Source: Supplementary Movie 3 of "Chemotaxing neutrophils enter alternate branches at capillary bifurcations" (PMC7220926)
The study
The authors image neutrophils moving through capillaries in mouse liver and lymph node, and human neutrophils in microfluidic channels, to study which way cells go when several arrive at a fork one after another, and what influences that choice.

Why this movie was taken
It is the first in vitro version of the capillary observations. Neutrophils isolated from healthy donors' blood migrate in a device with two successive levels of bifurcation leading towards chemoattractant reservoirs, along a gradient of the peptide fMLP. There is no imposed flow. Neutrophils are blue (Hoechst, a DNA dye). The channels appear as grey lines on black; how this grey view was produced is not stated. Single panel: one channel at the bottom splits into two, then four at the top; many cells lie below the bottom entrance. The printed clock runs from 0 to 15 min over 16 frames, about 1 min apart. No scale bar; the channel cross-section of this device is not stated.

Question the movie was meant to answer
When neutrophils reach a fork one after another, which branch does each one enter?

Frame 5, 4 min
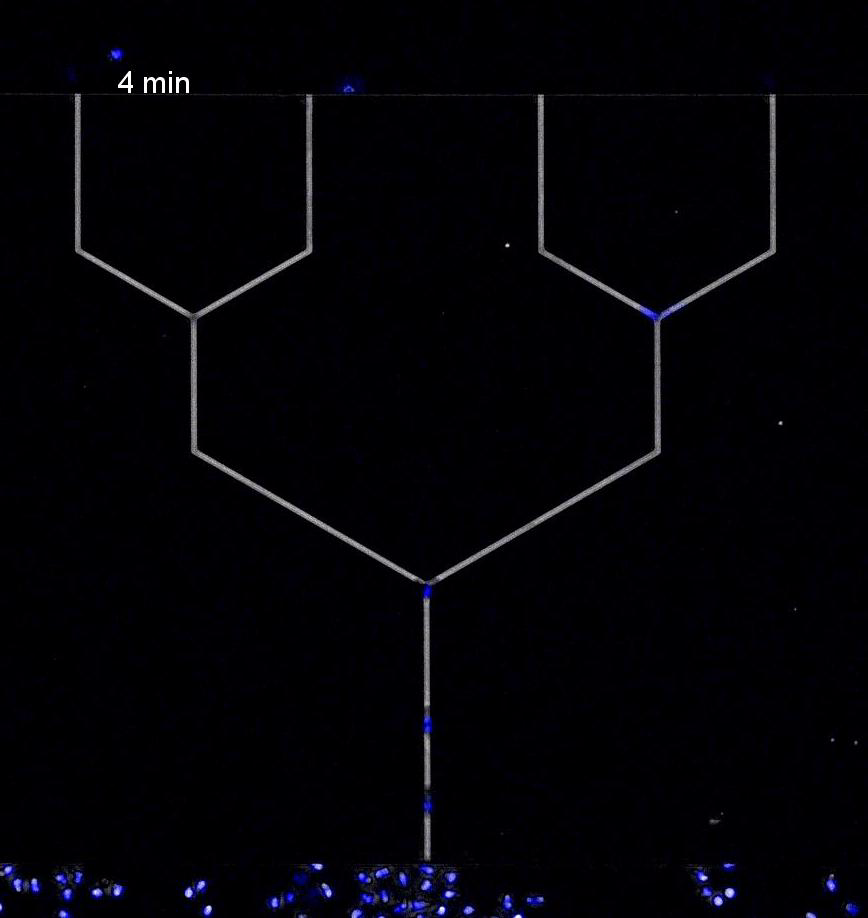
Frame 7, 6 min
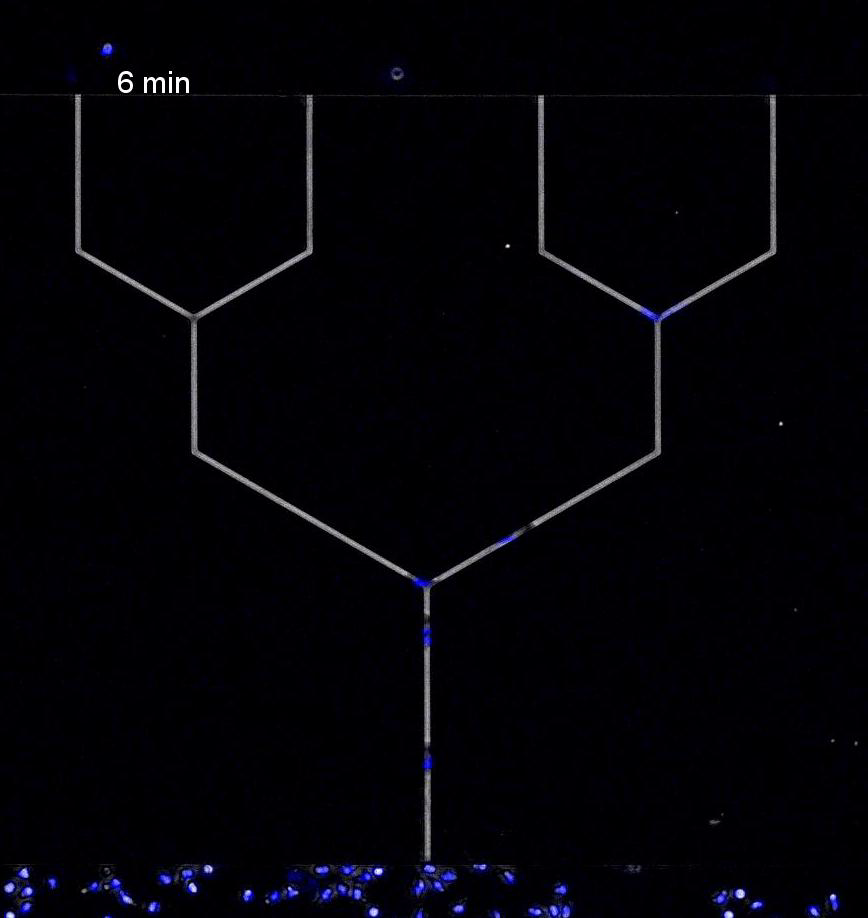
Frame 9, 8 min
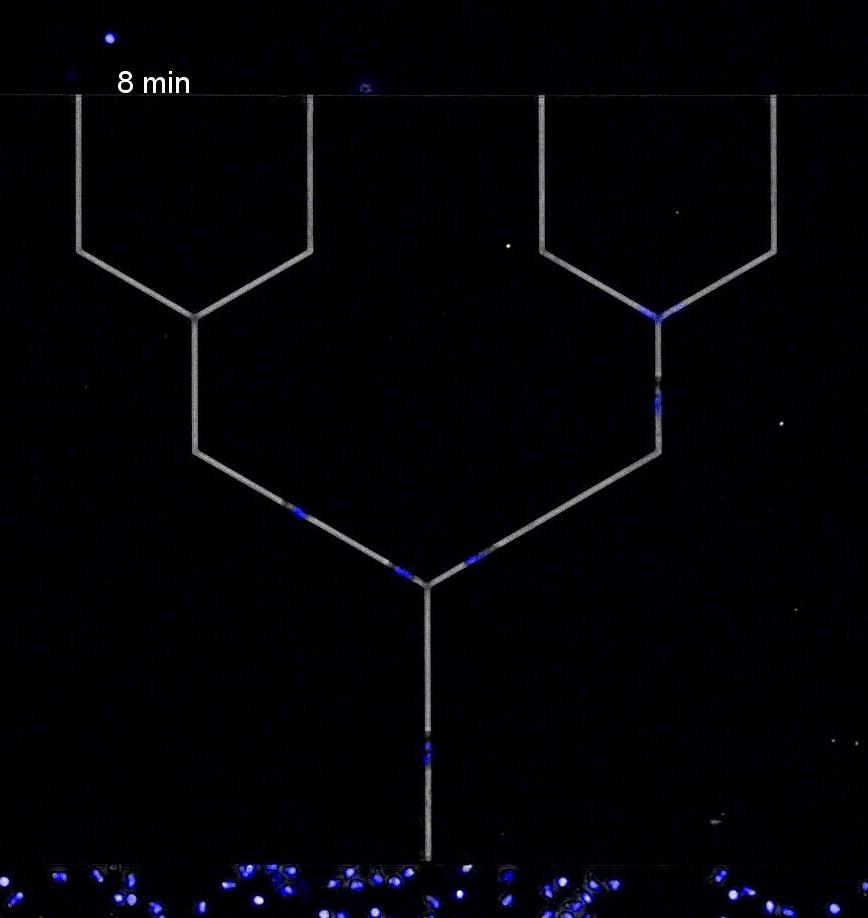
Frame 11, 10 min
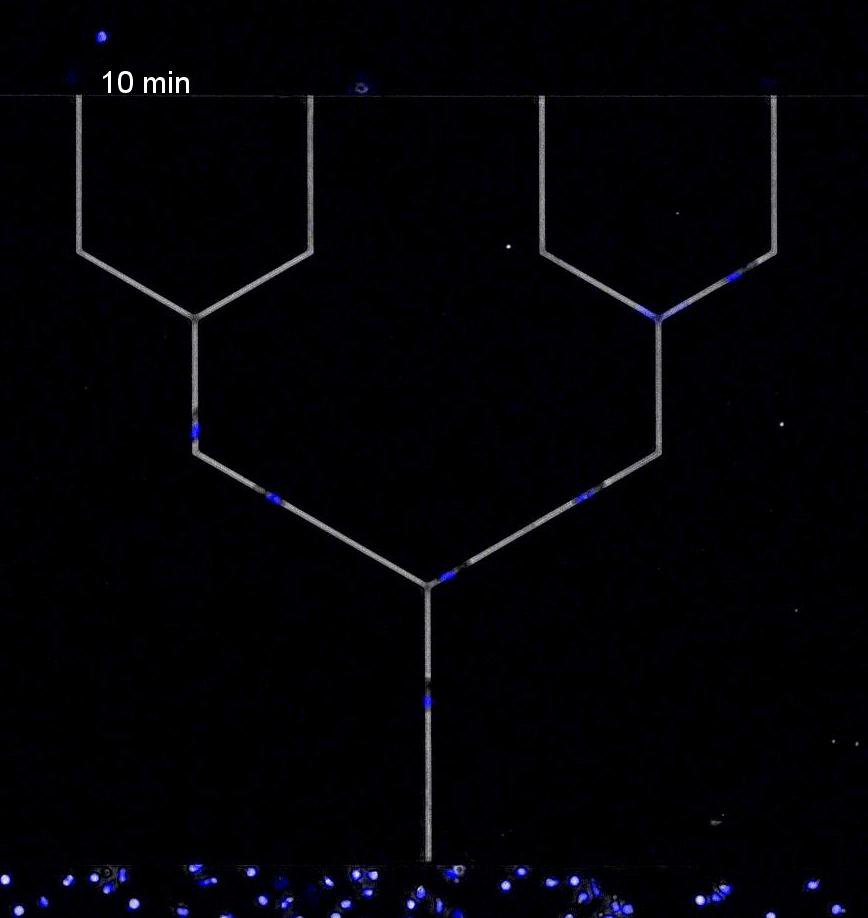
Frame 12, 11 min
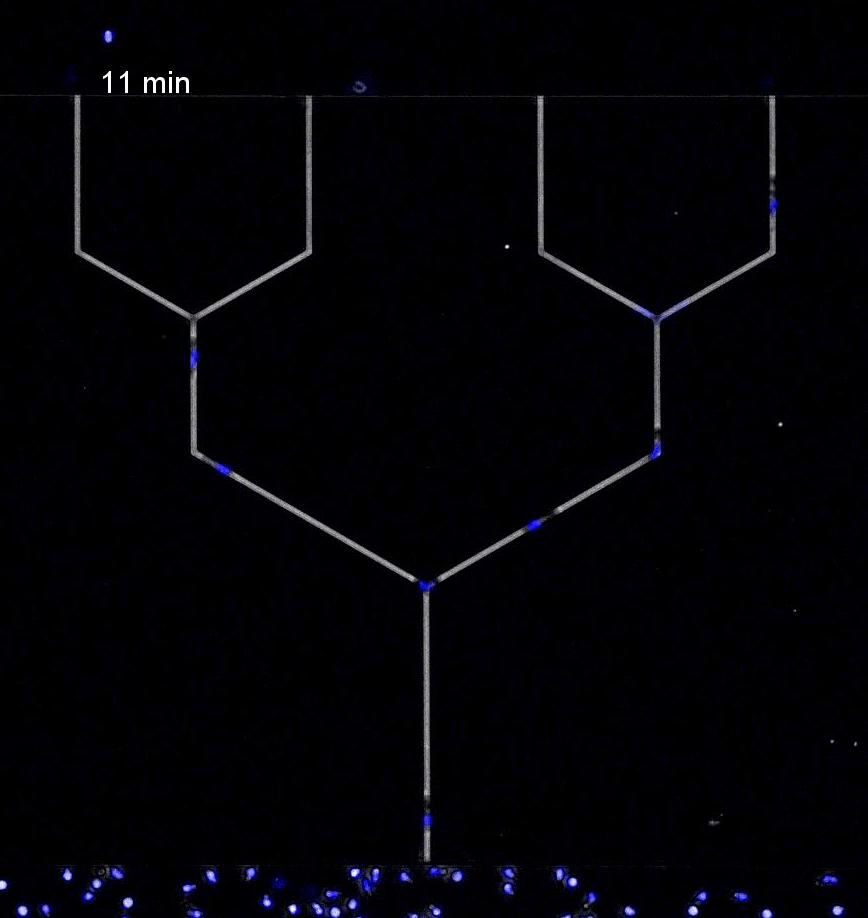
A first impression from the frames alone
Strict alternation persists when the two arms hold equal numbers of cells, so the nearest or newest occupant seems to matter more than the count. Seen: queue cells entered right, left, right, left, right, left, right. After the first choice, an unbiased coin gives this 1 time in 64. For the sixth and seventh cells (11 and 13 min), each arm held two cells below its upper fork, yet each took the arm whose nearest occupant was farther away. Dark fronts and nuclear signal reached into both bases before one side won within a minute. Inference: a short-lived local influence tips a front competition, through blocked, consumed or degraded fMLP or through hydraulic load. In a strictly alternating run, newest, nearest and 'opposite of the last' are almost the same variable, so the rule is not isolated.

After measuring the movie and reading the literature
Strict turn-taking confirmed; nearest-over-count rule not shown
Seven white blood cells in a row took turns at a fork, as the paper already reports, but tests in this and a second movie do not show that the nearest cell matters more than the number of cells in each arm.

What failed comes first. The idea that the nearest occupant outranks the number of cells needs nearness to predict choices when counts are equal. In Movie 4 it did so in 29 of 53, and when nearness and count disagreed in 4 of 8. Six variants of decision frame and window gave 15/37 to 26/43, only one reaching p 0.03. The physical tests, with plugs, tracer or bypass, cannot be run on these files.

The run itself is real. Crawling neutrophils fill their channel, and at Movie 3's first fork seven in a row went right, left, right, left, right, left, right. Cells six and seven each had two cells per side below the upper forks and took the side whose nearest cell was farther. Yet cells beyond the upper forks were still in the channels. With them, cell six faced two against three and cell seven three against two; both took the emptier side. Only cell three is a tie under both counts with unequal distances. Since cells do not overtake, nearest and newest coincide within each arm here.

One further event: at the right upper fork cells one and three both went right, the first having reached the reservoir edge. A stained patch there could have biased both.

Movie 4, at 30 s per image, gave 319 tracked choices in one device. Opposite-to-last fell from 28/35 within 1.5 min to 58/127 beyond 6 min; up to 3 min it exceeds a within-fork shuffle (p 0.002). Avoiding the nearest cell, 144/215, did no better than avoiding the fuller side, 115/162. The fall with distance, 40/48 to 52/87, weakens in other variants. Where nearest and last entrant disagreed within 3 min, nearest was right in 3/7 to 6/17. Favourable subsets (12/14 with recent entry, 12/16 when close, both at equal counts) were chosen afterwards, and the tracker misses cells.

The paper already reports this movie's alternation, 4-cell squads, an LRLRLR run and the fall to chance for lone cells; contact against distant is not significant there. It proposes gradient depletion and hydraulic resistance, which this movie does not test. Six alternations are unremarkable at its rates, 0.23 to 0.74. The nearest other paper opened models epithelial and endothelial trains by the immediate predecessor.

Verdict: a known alternation, confirmed in 6 of 6 follow-on choices; a short-lived effect of the last entrant is supported in two in vitro movies; nearest over count is not shown.

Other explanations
1. Whole-side load, cells past upper forks weighted less. For: right side for Movie 3 cells 2, 4, 6, for 5 at frame 11 and 7 at frame 14; Movie 4 fuller-side avoidance 115/162. Against: cell 3 tie; cell 5 tie at frame 10; cell 7 wrong at frame 15; small count coefficient. As contributor ~50%; as sole rule ~20%.
2. Opposite of the last entrant, short-lived. For: 6/6; 47/60 within 3 min; slightly ahead of nearest where they disagree (4/7, 7/12, 11/17), not significant. This is the same as 'newest' and cannot be told from a physical trace of that cell. ~60% as the better descriptor.
3. Lasting fork memory. Against: 58/127 beyond 6 min; one upper-fork repeat. <5%.
4. Chance. 1/64 under a coin, but alternation is established in 68 squads, 261 pairs and 993 cells. <3%.
5. Contact repulsion alone. For: contact has the highest percentages. Against: distant pairs alternate at ~95% in 3x5 and 5x5 channels with contact against distant non-significant; Movie 3 cells 5-7 chose with the nearest cell over 100 px away. ~10%.
6. Side bias. Movie 4 right fraction 0.517; paper 50/50. <2%.

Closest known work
PMC7220926 (opened, source): same alternation, same proposed causes and coarse distance classes. Left as new: only the count/nearest/newest comparison, which came out undecided, and a finer time course (28/35 falling to 58/127).
PMC13117676 (opened in part): nearest other paper. MDCK and MS-1 trains at symmetric T-junctions modelled as depending on the immediate predecessor; repulsion in MS-1; effects near the front; resistance analogy discussed. Differs: cell types, open grooves, no chemoattractant, no equal-count test in the passages read.
PMC10150694 (opened in part): HL60 fronts compete at a fork and commit late; neighbours excluded in the geometry tests. Same two-front stage; no queue.
PMC4260850, PMC4794234: seen in search lists only, not opened.

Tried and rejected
Grey view as gradient tracer: level along the tree, black reservoirs, not usable. Blue patch as a plug: cells pass it. Lasting memory: 58/127. Opposite-of-last with no occupant in range: 40/76, or 10/15 for gaps to 5 min, not significant. Nearest where opposite-of-last disagrees: 31/51, gap to 6 min 12/23. Equal counts, nearest at 25-45 px 11/21 and at 45-80 px 6/16. Tracker limits: at one hand-checked fork it got C3-C6 right (4/4) but missed C2 and gave some early calls not verified; recall elsewhere unknown, and a missed cell corrupts 'last'. About 40 cuts, no multiple-test correction; one device and donor. An earlier draft of this report gave 25 px as ~15 micrometres; the scale bar gives ~26.

